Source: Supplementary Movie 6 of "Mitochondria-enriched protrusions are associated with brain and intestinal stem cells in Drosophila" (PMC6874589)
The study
The authors examine quiescent and activated neural stem cells in larval Drosophila brains by electron microscopy, immunostaining and live imaging, and use the microtubule-stabilising drug Taxol to ask how microtubules matter to these cells.

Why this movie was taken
It is one of a set filming activated, dividing neural stem cells (neuroblasts, NB) in prophase or mitosis, with or without Taxol (Tx). This one is a Taxol-treated neuroblast, listed as in mitosis. Embryos and larvae were kept on 100 µM Taxol for about 2 days, and the brain was dissected and imaged live by confocal microscopy with Taxol in the medium. The insc-gal4 driver expresses EB1-EGFP, which binds growing microtubule plus ends, and CD8-GFP, a membrane marker; both are green fluorescent proteins, shown here together in greyscale. Single panel, labelled "NB+Tx" and "EB1" in the first frame. Scale bar 3 µm. No clock is printed in the frames shown and the frame interval is not stated.

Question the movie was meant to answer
How do EB1-labelled microtubules look and behave over time in a neuroblast exposed to Taxol?

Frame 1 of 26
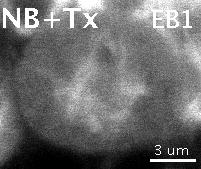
The large cell filling the field is a neuroblast, a stem cell that divides asymmetrically to renew itself and produce a smaller daughter destined to make neurons or glia. In untreated neuroblasts, two centrosomes organise a bipolar spindle along the cell's polarity axis; its microtubules grow and shrink constantly, letting them capture chromosomes and satisfy the spindle checkpoint. EB1 rides only on growing plus ends, so EB1-EGFP normally appears as moving comets, with a soluble pool in the cytoplasm. Taxol binds the microtubule lattice and suppresses shortening, and in other cells it often causes bundling, extra asters and mitotic delay. The movie asks whether plus ends here still grow, and in what arrangement.

At this moment the neuroblast, roughly 11 µm across and still rounded and undivided, concentrates EB1 in an irregular, several-lobed central mass, with arms around darker pockets that may hold chromosomes. I see no clear two-poled spindle, which fits microtubules disorganised by Taxol, although a spindle tilted out of the focal plane could look similar. Distinct comets are not resolved against the diffuse cytoplasmic signal, and CD8-GFP on internal membranes could contribute to the patches. Growth cannot be judged from one frame.

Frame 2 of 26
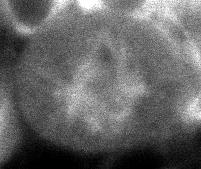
The neuroblast's EB1-rich central mass holds its arrangement over this interval: the same lobes and the same arms flank the same dark pocket, and the cell stays rounded with no furrow or elongation. Small differences in the brightness of the lobes are no larger than the noise. This persistence suggests that the lobes are lasting assemblies, probably microtubule bundles or clustered arrays, rather than chance groupings of passing comets.

A stable outline does not by itself mean the plus ends have stopped growing. In the paper's companion movie of an untreated mitotic neuroblast, the bright spindle pole persists while single EB1 comets around it change place from one frame to the next. Here no such comet stands out from the diffuse EB1 signal. Because the frame interval is unknown, this stillness could reflect Taxol-stabilised microtubules or simply a short gap between frames. No step toward anaphase is visible.

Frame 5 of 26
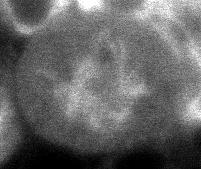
The neuroblast keeps its EB1-rich array in place through three more frames. The two large lobes on either side of the central pocket and the smaller lobes below them hold their positions and spacing, and the cell neither elongates nor furrows. A spindle assembling normally would be expected to focus its poles and line up along one axis, given enough time; these lobes do neither, which strengthens the idea of lasting bundles or clustered arrays, though the unknown frame interval limits how far this goes.

The array also has thin extensions that recur from frame to frame. A faint arm runs from one large lobe out toward the cortex, as an astral-like microtubule bundle would. Above the opposite, tapered lobe, two fine lines pass beside the small EB1-poor pocket, one hugging it and one just outside. They could be slender bundles, or membrane carrying CD8-GFP: a fenestrated membrane is reported around neuroblast spindles [PMC6003134]. No EB1 spot can be followed outward along any of them, so the movie still does not show whether plus ends are growing or have largely stalled under Taxol.

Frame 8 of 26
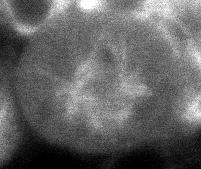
The neuroblast still holds its EB1-rich array in the same multi-lobed layout, with no remodelling that stands out from the noise over these three frames. The tapered lobe's tip keeps its distance from the cell centre to within about 0.1 µm, so nothing indicates that its microtubules have grown outward. The faint arm toward the cortex and the two fine lines beside the small pocket also stay where they were.

The small EB1-poor pocket remains elongated, roughly 1.2 by 0.8 µm, which suits a chromosome or an organelle held within the array. If Taxol is stabilising these microtubules, such a fixed framework is what would be expected, but EB1 could still bind and leave it within each frame interval. The cell shows no focused spindle poles, elongation or furrow, and I cannot follow individual EB1 comets.

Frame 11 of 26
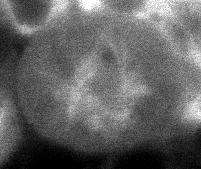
The neuroblast's EB1-rich array shows no net growth or reorganisation over these three frames. Its two main lobes stay in place, the tapered lobe's tip shifts by no more than about 0.2 µm and the cell stays rounded with no furrow.

What persists is the framework: microtubules, probably stabilised by Taxol, holding their layout while EB1 may still exchange on and off them. EB1 at the lobes could mark many short-lived plus ends packed together or, at high expression, weak binding along the lattice; blurred signal cannot separate these. The faint arm toward the cortex and the small pocket at the top of the array also keep their places. The pocket is probably a real EB1-poor region, such as a chromosome or an organelle, rather than a chance gap.

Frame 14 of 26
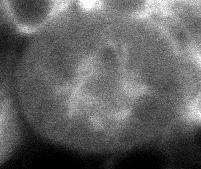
The neuroblast's EB1-rich array keeps its layout, but the balance of EB1 within it is beginning to shift. The lower lobe beneath the tapered lobe has become brighter against the cytoplasm than in the opening frames, while the large arm-bearing lobe on the opposite side of the pocket has not gained. The change is small and gradual, and no bright spot travels between the lobes. EB1 could be accumulating on one set of bundles, or the array could be tilting slightly through the focal plane.

The two fine lines beside the small EB1-poor pocket remain as clear as before, so they are lasting structures, either slender microtubule bundles or internal membrane bearing CD8-GFP. If they are bundles, together with the lobe opposite they enclose both pockets like a loose cage, an arrangement that could form if stabilised microtubules pack around chromosomes without being focused into two poles. The cell still shows no furrow or elongation.

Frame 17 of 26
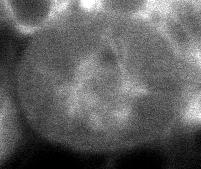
The neuroblast's EB1-rich array stays in place for three more frames, with no sign of poles focusing, chromosomes separating or the cell furrowing, yet its faint arm toward the cortex has weakened. Its contrast against the cytoplasm, steady through the first dozen or so frames, is now about a third lower. The arm fades where it lies rather than shortening toward the lobe. An astral-like bundle could be losing EB1, or it could be leaving the focal plane.

The two fine lines by the small EB1-poor pocket persist at about their former contrast, so the fading is not a general loss of fine detail. The lower lobe beneath the tapered lobe stays brighter than at the start, and the tapered lobe's tip has not moved outward. A layout this steady, with slow local changes in brightness, fits Taxol-stabilised microtubules; without visible comets, EB1 exchange or brief growth within the lobes remains possible.

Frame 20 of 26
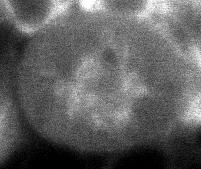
The neuroblast makes no visible progress through mitosis over these three frames: its EB1-rich lobes still surround the central pocket, no two-poled spindle comes into focus, and the cell neither elongates nor furrows. The tapered lobe keeps its wedge shape and its tip stays at the same distance from the centre, so plus ends are not pushing it outward.

The small EB1-poor pocket has slowly become rounder, from about 1.2 by 0.8 µm in the opening frames to about 1.1 by 0.9 µm, while its area hardly changes. A chromosome or organelle turning slightly, or the whole array tilting in the focal plane, would produce this; a tilt could also account for the weakened arm toward the cortex. Both fine lines beside the pocket are still present and show no directed travel like that of a comet. This leaves open whether the lines are microtubules or CD8-GFP-bearing membrane, and whether EB1 is still exchanging within the stable lobes.

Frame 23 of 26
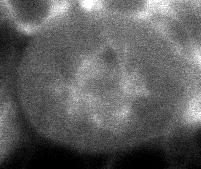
The neuroblast's EB1-rich array again keeps its layout, with no focused spindle poles, chromosome separation or furrow, but the slow shift in its brightness continues. The arm toward the cortex has lost about half of its opening contrast, and the large lobe that bears it is about a tenth lower relative to the cytoplasm. The lower lobe on the opposite side holds the gain it made earlier and stands about a fifth higher than at the start.

These changes build up in one sense over many frames, so they are not flicker. EB1 may be leaving one group of stabilised bundles while another retains or gains it, or the array may be tilting; neighbouring cells also change slightly in brightness, so slow tissue or focus drift is a real alternative. The tapered lobe shows no lasting change in shape or reach, and the two fine lines by the small pocket stay visible. The overall steadiness fits Taxol-stabilised microtubules, but does not show whether plus-end growth has stopped.

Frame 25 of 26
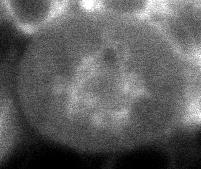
The neuroblast ends this interval with its EB1-rich array laid out as before and still undivided, with no focused poles, separating chromosomes or furrow. The lower lobe beneath the tapered lobe keeps its raised brightness, so that gain is lasting, while the arm toward the cortex stays at about half its opening contrast or less. The two fine lines by the small EB1-poor pocket remain distinguishable. Differences between these last frames are no larger than the noise, and none shows the directed travel of a growing plus end.

Across the movie, the neuroblast keeps a lasting, unfocused EB1 array without visible moving comets, whereas comets stand out in the companion movie of an untreated mitotic neuroblast. This fits Taxol-stabilised microtubules, probably with reduced dynamics. Without known frame intervals, and with one cell of each kind that may differ in depth and focus, it cannot prove that growth is suppressed or mitosis arrested.

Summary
A dividing neuroblast normally builds a bipolar spindle from microtubules that constantly grow and shrink. EB1 binds the growing plus ends, while Taxol stabilises the lattice and suppresses shortening. In this Taxol-treated cell, EB1-EGFP fills a central, many-lobed array around EB1-poor pockets, without two clear poles in this focal plane. The lobes are probably bundled or clustered microtubules; the two largest could also be broad poles of an irregular spindle, since in other cells Taxol produces multiple mitotic asters [PMC4015978]. CD8-GFP on internal membranes may contribute.

The array keeps its layout from frame 1 to frame 25; elapsed time is unknown because neither a clock nor a frame interval is given. Frame-to-frame changes in the lobes are no larger than the noise, and the tapered lobe makes no lasting advance. Slower changes do build up: a faint arm toward the cortex loses about half its contrast, mostly after frame 13; the large lobe bearing it falls by about a tenth relative to the cytoplasm; and a lower lobe on the opposite side rises by about a fifth. Two fine lines beside the small upper pocket are present throughout. The neuroblast stays rounded, with no elongation, furrow or visible chromosome separation.

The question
The movie answers this partly. EB1 appears as a diffuse cytoplasmic signal plus a lasting, unfocused, multi-lobed central array, as frames 1, 5, 14, 20 and 25 show. Its pattern barely changes over ten frames, and no moving comet stands out. In the companion untreated mitotic neuroblast (Supplementary Movie 4), EB1 marks a bright pole with many separate comets, and the pattern is largely replaced over ten frames. Comets of similar sharpness, moving between frames with even half that contrast, should mostly have been visible here; much fainter, blurred or very slow ones could be missed. This fits Taxol-stabilised microtubules with reduced dynamics. It does not establish that plus-end growth has stopped, because frame intervals are unknown and the two cells may differ in depth, focus and mitotic stage. Nor, from one cell without a chromosome marker, can it show that Taxol caused this arrangement or arrested mitosis.

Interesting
First, the small EB1-poor pocket above the central region persists throughout and slowly rounds, from about 1.2 by 0.8 µm in the opening frames to about 1.1 by 0.9 µm at the end, with little change in area. It could be a chromosome, vesicle or other organelle turning or tilting; I am confident of the persistence and fairly confident of the rounding, but not of its identity. Histone-RFP with organelle or membrane dyes would test this.

Second, the arm and its large lobe fade while the opposite lower lobe brightens. EB1 may be redistributing between stabilised bundles, or the array may be tilting; slow tissue or focus drift is possible because neighbouring cells also change in brightness. The trend is clear, its cause is not; z-stacks with labelled tubulin and a centrosome marker would help.

Third, the two fine lines beside the pocket could be slender bundles or membrane carrying CD8-GFP. A fenestrated membrane is reported around the spindles of larval neuroblasts [PMC6003134], which makes membrane plausible. Their persistence is certain, their identity open; separately coloured CD8 and EB1 reporters could distinguish the two.

